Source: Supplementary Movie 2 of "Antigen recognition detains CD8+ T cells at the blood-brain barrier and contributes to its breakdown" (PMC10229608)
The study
The authors use cultured primary mouse brain microvascular endothelial cells (pMBMECs), a model of the blood-brain barrier, and live mice to study how CD8+ T cells interact with brain endothelium that can or cannot present their antigen.

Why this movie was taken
It films naïve OT-I CD8+ T cells, whose receptor recognises the ovalbumin peptide SIINFEKL on MHC class I, superfused over TNF-α/IFN-γ-stimulated pMBMEC monolayers. Four panels: left, wild-type pMBMECs; right, B2M knockout pMBMECs, lacking functional MHC class I; top, pulsed with VSV control peptide, not recognised by OT-I cells; bottom, pulsed with SIINFEKL. Phase contrast is grey; some cells carry an orange-red signal, probably the T cell fluorescence, but its label is not stated for this movie. Author-drawn circles mark behaviour: green probing, orange crawling, pink detachment. The yellow arrow gives flow direction (leftward). One frame per 10 s for 30 min; the methods give 5 min low shear (0.1 dyn/cm2), then 1.5 dyn/cm2. Scale bars 50 µm.

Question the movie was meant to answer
How do naïve T cells behave on the endothelium under flow, and does this depend on peptide or MHC class I?

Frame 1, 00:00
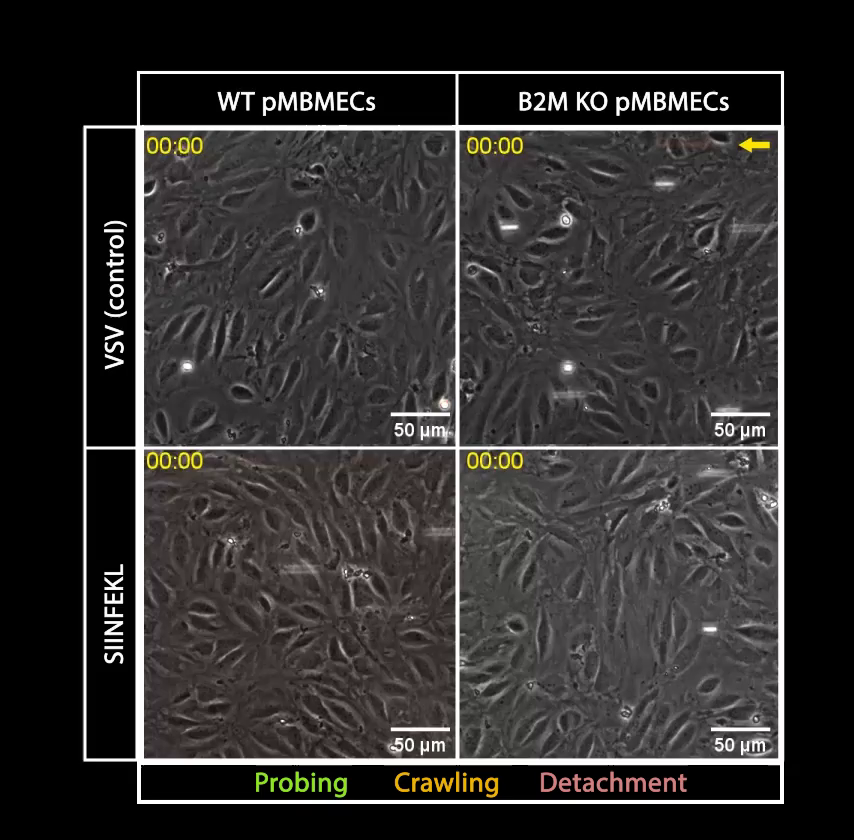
Brain endothelial cells form confluent monolayers in all four chambers, their spindle-to-oval bodies packed side by side as a model of the blood-brain barrier's inner lining. TNF-α/IFN-γ should have inflamed them; in other work these cytokines raise the adhesion molecules ICAM-1 and VCAM-1, and IFN-γ raises MHC class I. A passing T cell normally slows, arrests through integrins, then polarises to crawl or probe in place while shear pulls on it. Wild-type endothelium can also display SIINFEKL on MHC class I to the OT-I receptor. VSV peptide removes that cognate signal, and B2M loss removes the functional MHC class I that presents it, so the comparison separates general inflammatory adhesion from antigen recognition.

The T cells are just arriving. Streaks parallel to the flow axis in the B2M knockout and SIINFEKL chambers are probably T cells still carried by the stream, smeared by their movement during the exposure. A few compact, phase-bright round cells, clearest in the two VSV chambers, may be slow or newly arrested T cells, though one frame cannot prove attachment. No cell is yet marked as probing, crawling or detaching, and the sparse cells give no basis for comparing conditions. Flow is presumably in its low-shear accumulation phase.

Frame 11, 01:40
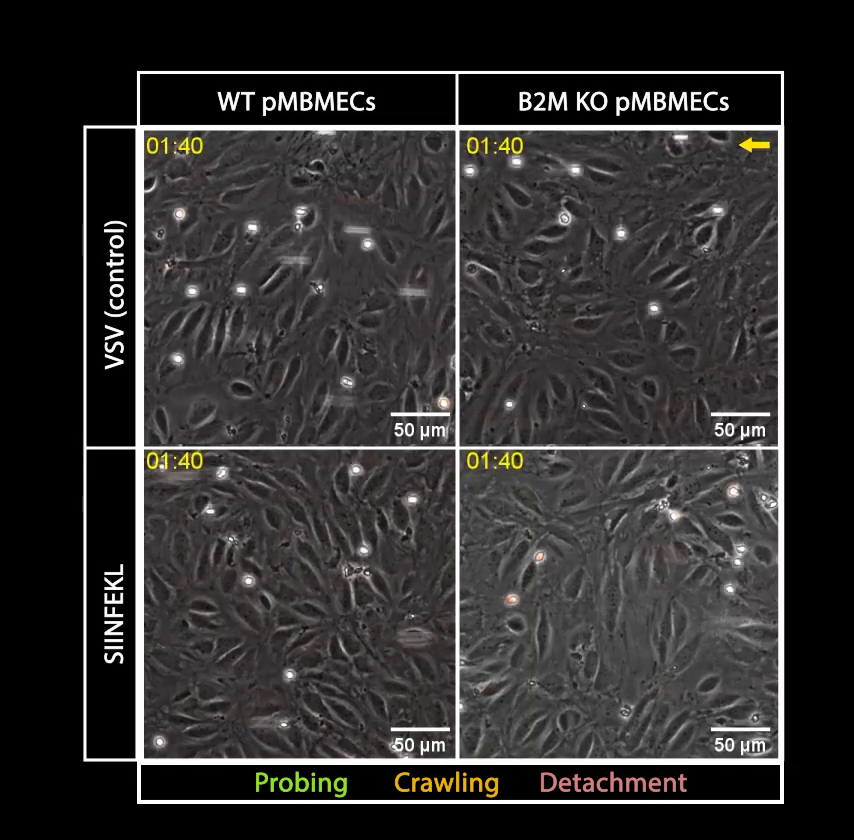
Naïve T cells are now reaching all four monolayers in larger numbers, and a few convert from drifting along the endothelium to firm arrest. Most remain transient: compact, phase-bright cells appear at new sites instead of staying put, so they are probably moving slowly near the surface or tethering only briefly. This corrects my first reading: most of the bright cells initially seen in the VSV chambers had moved on, although one at the downstream-opposite edge of the wild-type VSV field stays throughout.

The clearest captures are on SIINFEKL-pulsed B2M knockout endothelium, where two T cells hold their positions from about 00:50 and a third from 01:10. Their orange-red signal overlies their bodies, as expected for stationary cells imaged in successive channels. Capture here therefore does not require endothelial MHC class I; cytokine-induced integrin ligands such as ICAM-1 and VCAM-1 probably suffice. No cell is yet marked as probing, crawling or detaching, and these few arrests do not establish a difference between conditions.

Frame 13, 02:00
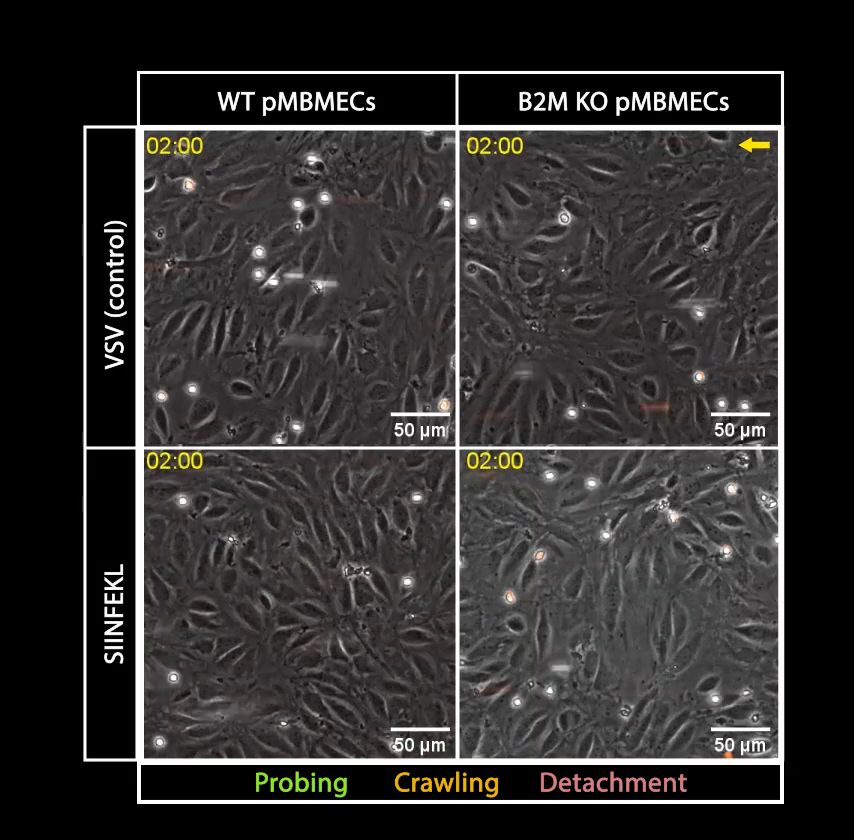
Naïve T cells are still sampling the inflamed endothelium with mostly brief contacts, while a small arrested pool persists. On SIINFEKL-pulsed B2M knockout endothelium, four fluorescent cells stay essentially where they were for all 20 s. Two look slightly elongated, perhaps the first spreading or polarisation after arrest, but any shift is too small to call crawling. A fifth appears at a new site, too recently to call arrested.

On wild-type VSV endothelium, the long-held cell at the field edge stays, but another cell that held for 10 s is gone by 02:00. The fluorescent cell then seen about 25 µm away is probably a different one, since crawling that far in 10 s is implausible. This fits a weak tether that failed to mature into firm integrin-mediated arrest.

One cell on SIINFEKL-pulsed wild-type endothelium also holds its position. Retention thus occurs with and without MHC class I; no peptide effect is evident yet.

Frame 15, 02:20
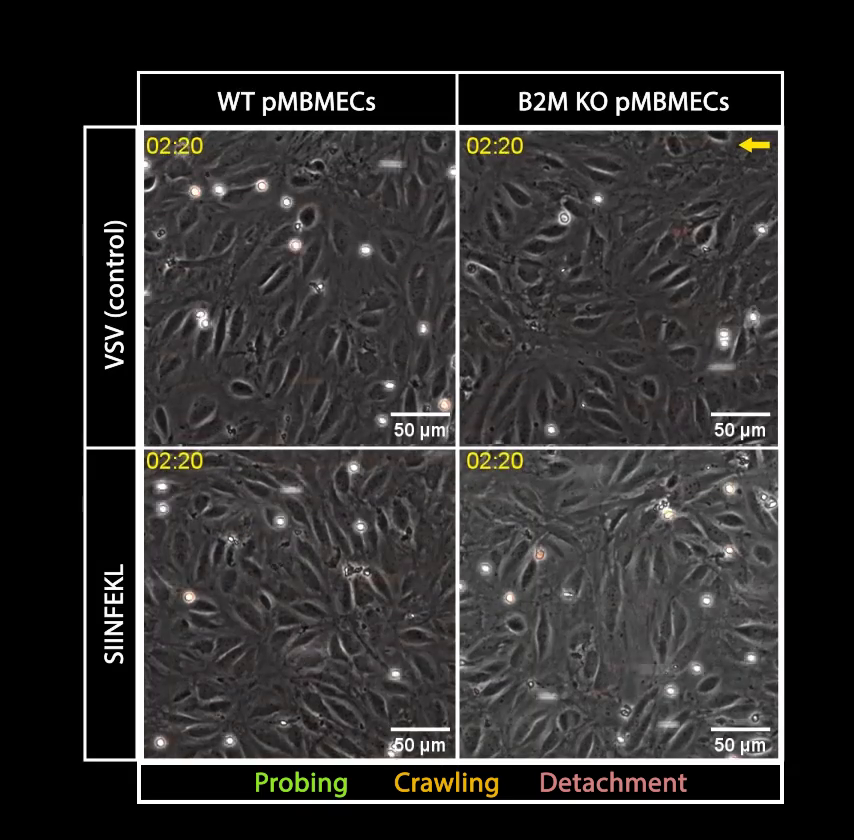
Naïve T cells continue to settle slowly on the endothelium, and the clearest progress is again on SIINFEKL-pulsed B2M knockout cells. All five fluorescent T cells there keep their places for the full 20 s, so the newcomer of 02:00 now looks arrested as well. One that seemed elongated is round again, so its shape gives no evidence of lasting polarisation; adhesion is probably integrin-based, without a committed front and rear yet.

Retention is sparser elsewhere. The edge cell stays on wild-type VSV endothelium, and a second T cell probably lands there near 02:10 and remains at 02:20. One cell holds on wild-type SIINFEKL endothelium, while on B2M knockout VSV endothelium the fluorescent cell seen at 02:00 has gone. Most other phase-bright cells change sites every 10 s, still drifting or briefly tethering.

More cells on one monolayer could reflect uneven delivery or local adhesiveness; antigen presentation cannot explain it, because B2M knockout cells lack functional MHC class I. No behaviour is marked yet.

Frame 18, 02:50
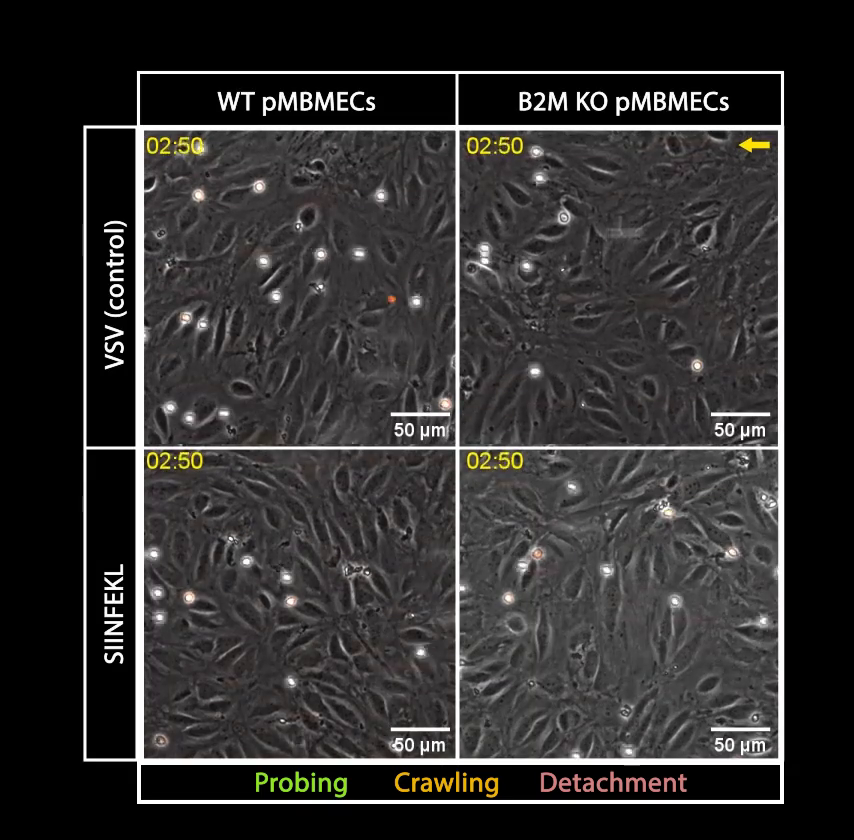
Naïve T cells are now gaining stable footholds on more of the monolayers, although adhesion is still reversible. On SIINFEKL-pulsed B2M knockout endothelium, four of the five fluorescent T cells stay in place, but the one nearest an upstream corner has gone. My earlier view that all five were arrested was premature: its integrin bonds probably never consolidated.

Wild-type endothelium catches up. With SIINFEKL, the longest-held cell, at a downstream corner since about 01:30, becomes less phase-bright while its fluorescence grows clearer, possibly as it flattens; a cell that landed at 02:20 remains, and another settles by 02:40 and holds. With VSV, the edge cell and two others hold, while another shifts about 10 µm downstream between 02:30 and 02:40 before stopping, as expected if weak tethers give way to firmer adhesion. A knockout VSV cell also holds from 02:40.

Most other T cells still pass; one isolated fluorescent spot without a phase-bright body probably marks a cell moving between exposures. Capture across all four conditions still suggests general inflammatory adhesion, not antigen recognition.

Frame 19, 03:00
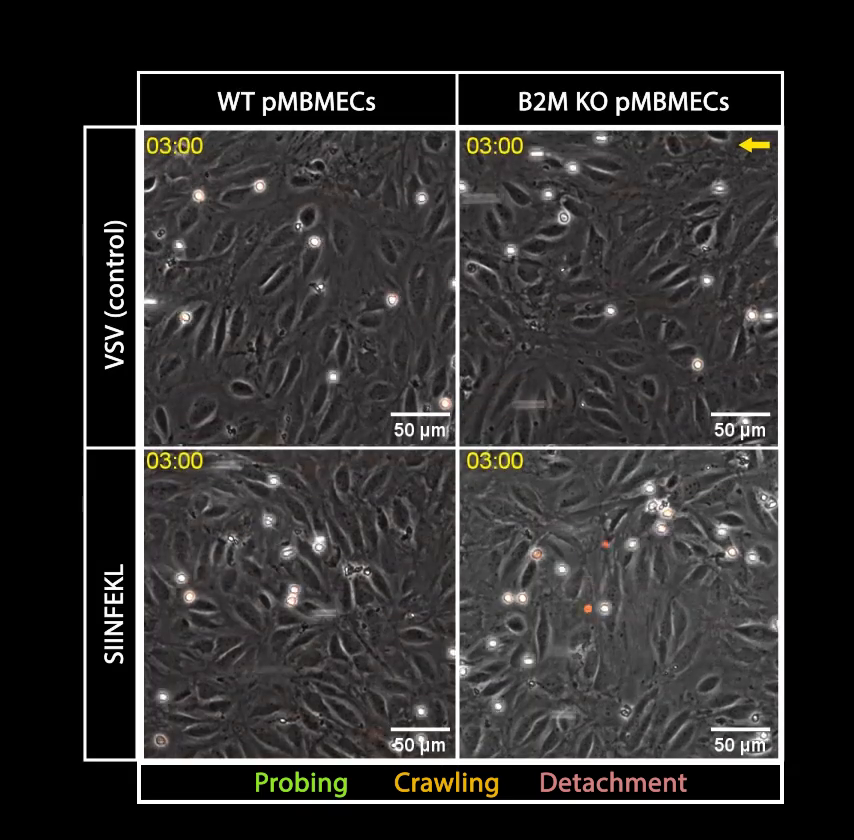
Naïve T cells keep converting from slow drifting to arrest, and one landing on wild-type VSV endothelium now spans two frames. The fluorescent spot that lacked a body at 02:50 has a phase-bright cell exactly on it at 03:00, so I was wrong to treat it simply as a passing cell: it probably slowed and stopped just as the fluorescence was recorded. SIINFEKL-pulsed B2M knockout endothelium shows two more such spots, each roughly 15–20 µm downstream of a phase-bright cell, probably the same cells still moving between exposures.

The arrested pool otherwise holds. All four knockout SIINFEKL cells remain, while new fluorescent cells appear beside one and near another. On wild-type SIINFEKL endothelium, three hold and a newcomer settles against one, perhaps at a locally adhesive patch or slowed by its neighbour. Newcomers also appear on knockout VSV endothelium. One frame cannot prove firm arrest, and recruitment across all conditions still points to inflammatory adhesion. No behaviour is marked yet.

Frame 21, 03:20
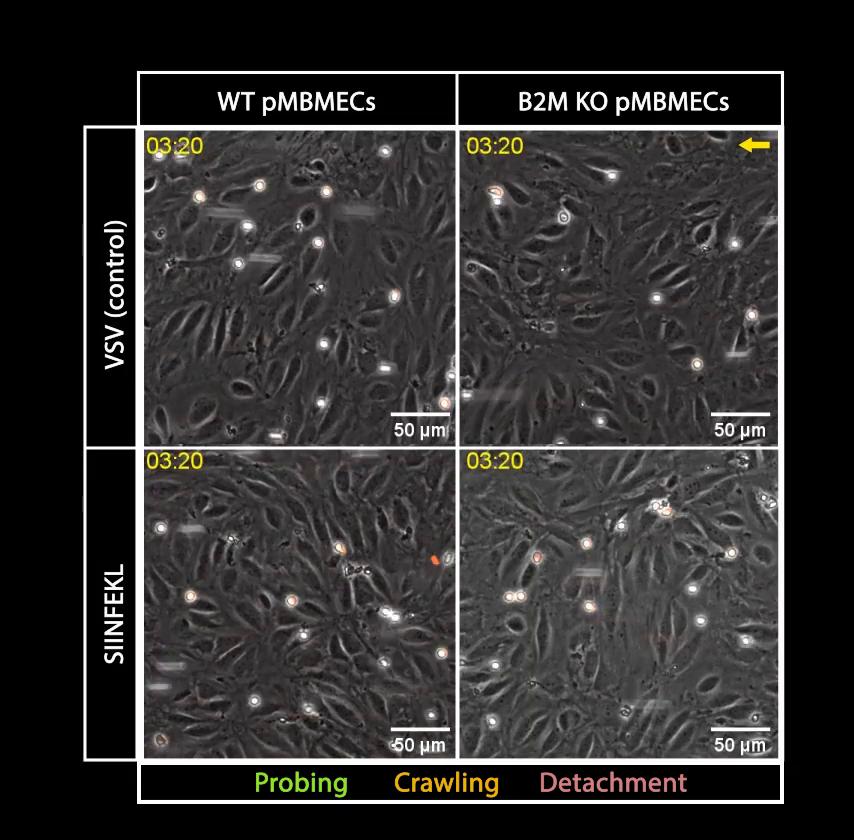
Naïve T cells are completing more captures, while weaker contacts still fail. The two cells I thought were moving on SIINFEKL-pulsed B2M knockout endothelium were indeed slowing. By 03:10 one had a body exactly on its earlier fluorescent spot, the other sat about 18 µm further downstream, and both stayed put through 03:20. Rolling or drifting there probably ended in integrin-mediated arrest, again without endothelial MHC class I.

Other newcomers did not consolidate. The cell that had settled against a neighbour on wild-type SIINFEKL endothelium left by 03:10 while its neighbour stayed, so my locally adhesive patch idea loses support. A knockout SIINFEKL newcomer near the upper cluster also left, as did one fluorescent cell on wild-type VSV endothelium.

One new cell holds from 03:10 on each VSV monolayer. On wild-type SIINFEKL endothelium, more fluorescent cells reach the surface at 03:20, one with its signal displaced downstream of its body, so it was still moving. No peptide effect is evident, and no behaviour is marked.

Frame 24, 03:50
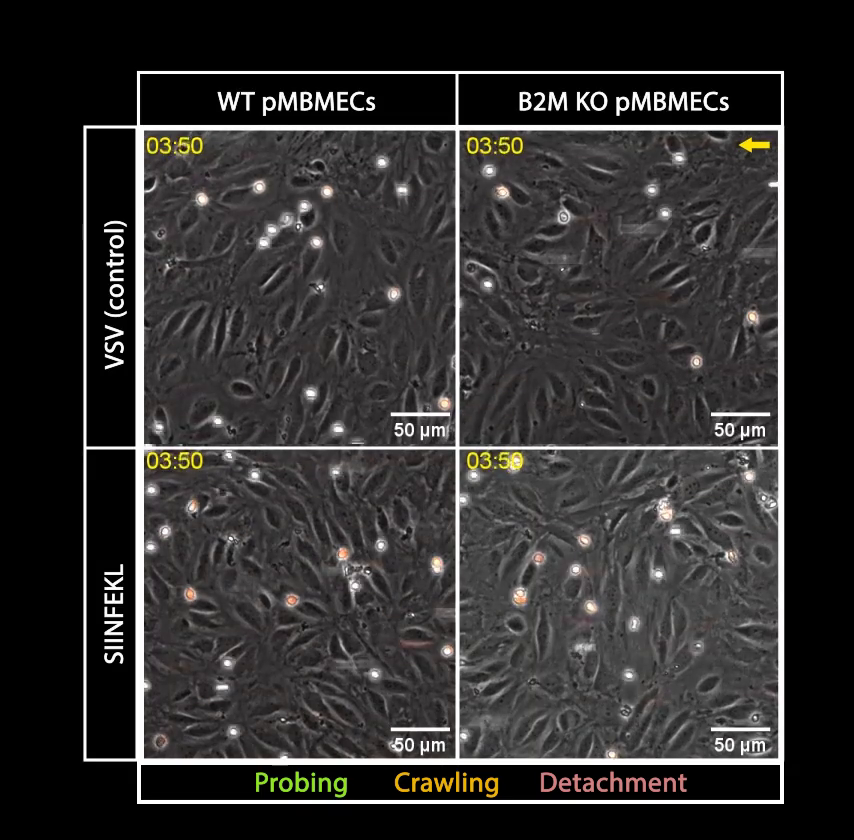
The arrested T cells are now consolidating: several begin to flatten onto the endothelium while new ones still land. On wild-type SIINFEKL endothelium, three held cells lose phase brightness but keep their fluorescence, as expected for spreading that enlarges the integrin contact. One of them, landed by 03:20, also shifts about 5 µm, mainly across the flow, by 03:40 and then stays, perhaps as it settles its contact, but too little to call crawling. Knockout SIINFEKL cells dim too, the clearest by 03:50, so flattening does not require endothelial MHC class I.

The fluorescent cell still moving at the upstream edge of wild-type SIINFEKL endothelium stopped by 03:30 and holds. By contrast, a touching pair there probably drifted together about 60 µm in 10 s, then left, a speed consistent with cells that never arrested. Two abutting knockout SIINFEKL cells press together and pivot, so that by 03:50 they lie across the flow instead of along it; both stay attached, so their contacts hold while still being rearranged.

Fluorescent cells mostly hold on both VSV monolayers, while non-fluorescent ones pass, including a loose file over wild-type cells. No behaviour is marked, and no peptide effect is evident.

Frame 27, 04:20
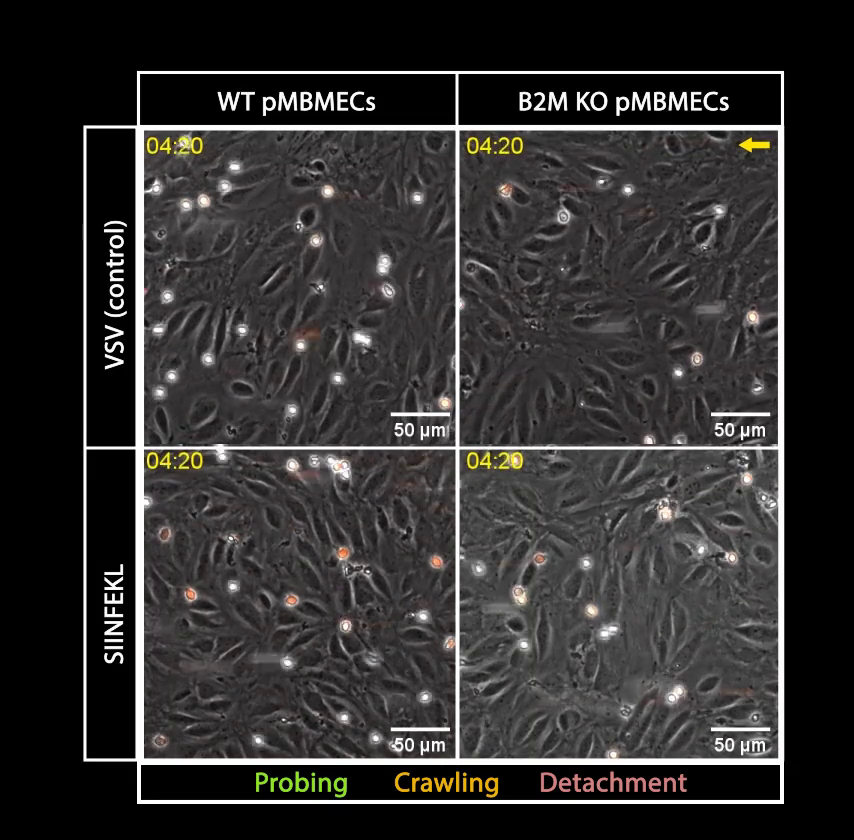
Several arrested T cells now go beyond rounding down and change shape, as expected when integrin contacts spread and the cortex starts to polarise. On wild-type VSV endothelium, one fluorescent cell becomes oval and less phase-bright and shifts about 6–7 µm by 04:20. On wild-type SIINFEKL endothelium, the cell at the upstream edge shifts about 6 µm, mainly across the flow, so drag alone is an unlikely cause. Both may be starting to crawl. A knockout VSV cell turns irregular and dim with little movement, so this spreading requires neither cognate peptide nor MHC class I.

Spreading can also be fast. On wild-type SIINFEKL endothelium, a cell that has sat round and bright near the downstream edge since 03:20 flattens in place between 03:50 and 04:00, when its fluorescence becomes visible over a dim oval body. Adhesion elsewhere remains reversible: a fluorescent cell seen near it only at 03:50 is gone by 04:00, another leaves knockout SIINFEKL endothelium after 04:00, and one leaves wild-type VSV after 04:10. The knockout SIINFEKL pair stays together. No peptide effect is evident.

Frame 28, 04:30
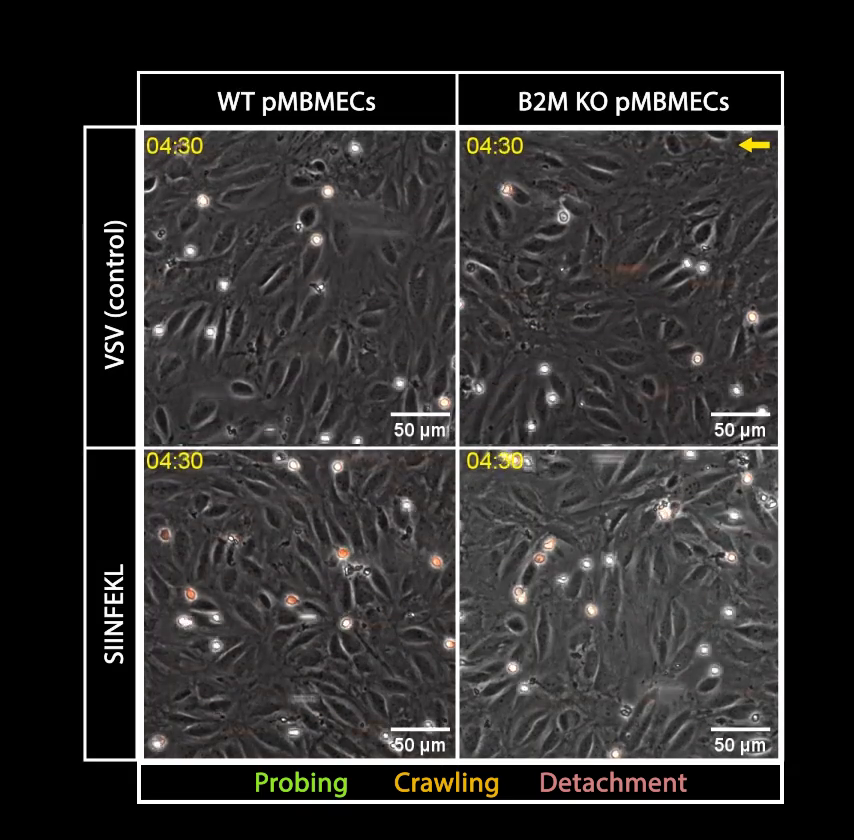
The T cells are sorting into a stable adherent pool and a moving stream. On wild-type VSV endothelium, four fluorescent cells keep their places while nearly all of the roughly 17 other phase-bright cells are replaced by about half as many at new sites, so those contacts were not firm adhesions. Faint elongated fluorescent streaks without matching bodies suggest that the passing cells I called non-fluorescent may also be labelled, their signal smeared by motion.

Spreading has not secured every cell: the oval, dim cell on wild-type VSV endothelium that I thought might be starting to crawl is gone, so its shift may have been slippage before release. By contrast, seven flattened or rounded cells hold on wild-type SIINFEKL endothelium, though a tight cluster near its edge thins to one. Most fluorescent cells also hold on both knockout monolayers, and one oval newcomer appears beside an arrested knockout SIINFEKL cell. Endothelial MHC class I still seems unnecessary for capture.

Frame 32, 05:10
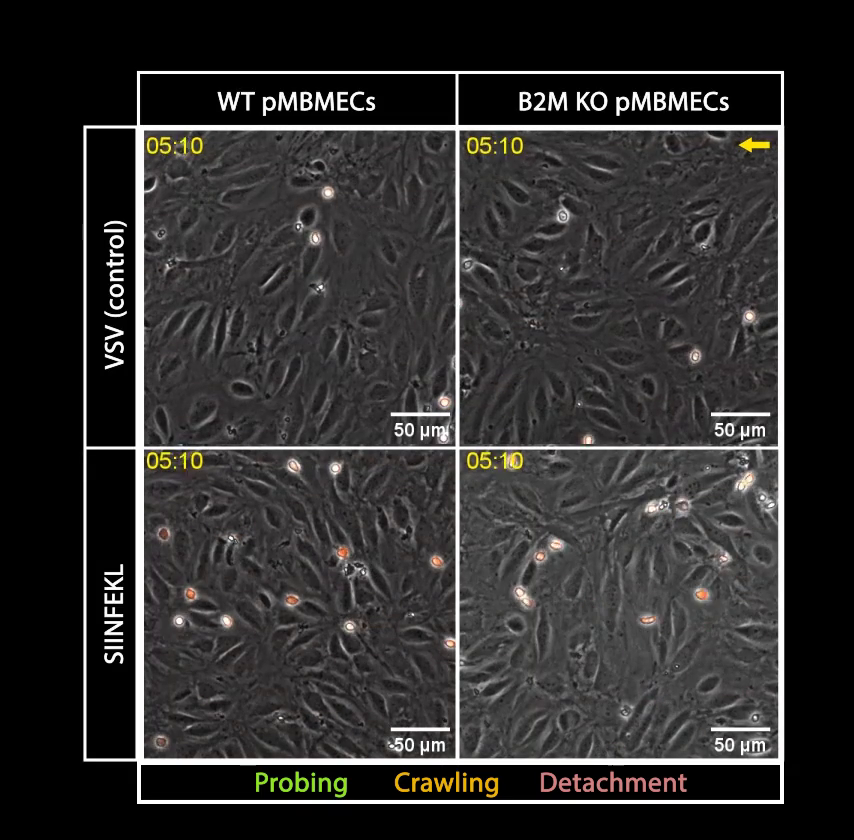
The T cells now face a strength-of-adhesion test: shear has probably stepped up to the 1.5 dyn/cm² phase between 04:50 and 05:00, because nearly all loosely associated round cells vanish from every monolayer at once and faint flow-aligned streaks replace them. Cells still held have enough integrin bonds to resist the extra drag.

My low-shear "arrested" pool included weaker attachments: one long-held cell on each VSV monolayer is gone by 05:00, and a round cell on SIINFEKL-pulsed B2M knockout endothelium survives the step but leaves by 05:10. Both SIINFEKL monolayers keep about ten cells or more, VSV monolayers about three, but uneven delivery could explain this, and the knockout excludes a need for endothelial MHC class I.

Two knockout SIINFEKL cells that arrived by 04:50, one elongated, move about 8–9 µm upstream by 05:10. Drag cannot drive that, so they are probably beginning to crawl; in other work, LFA-1 on ICAM-1 supports upstream migration. Most wild-type SIINFEKL cells hold their places.

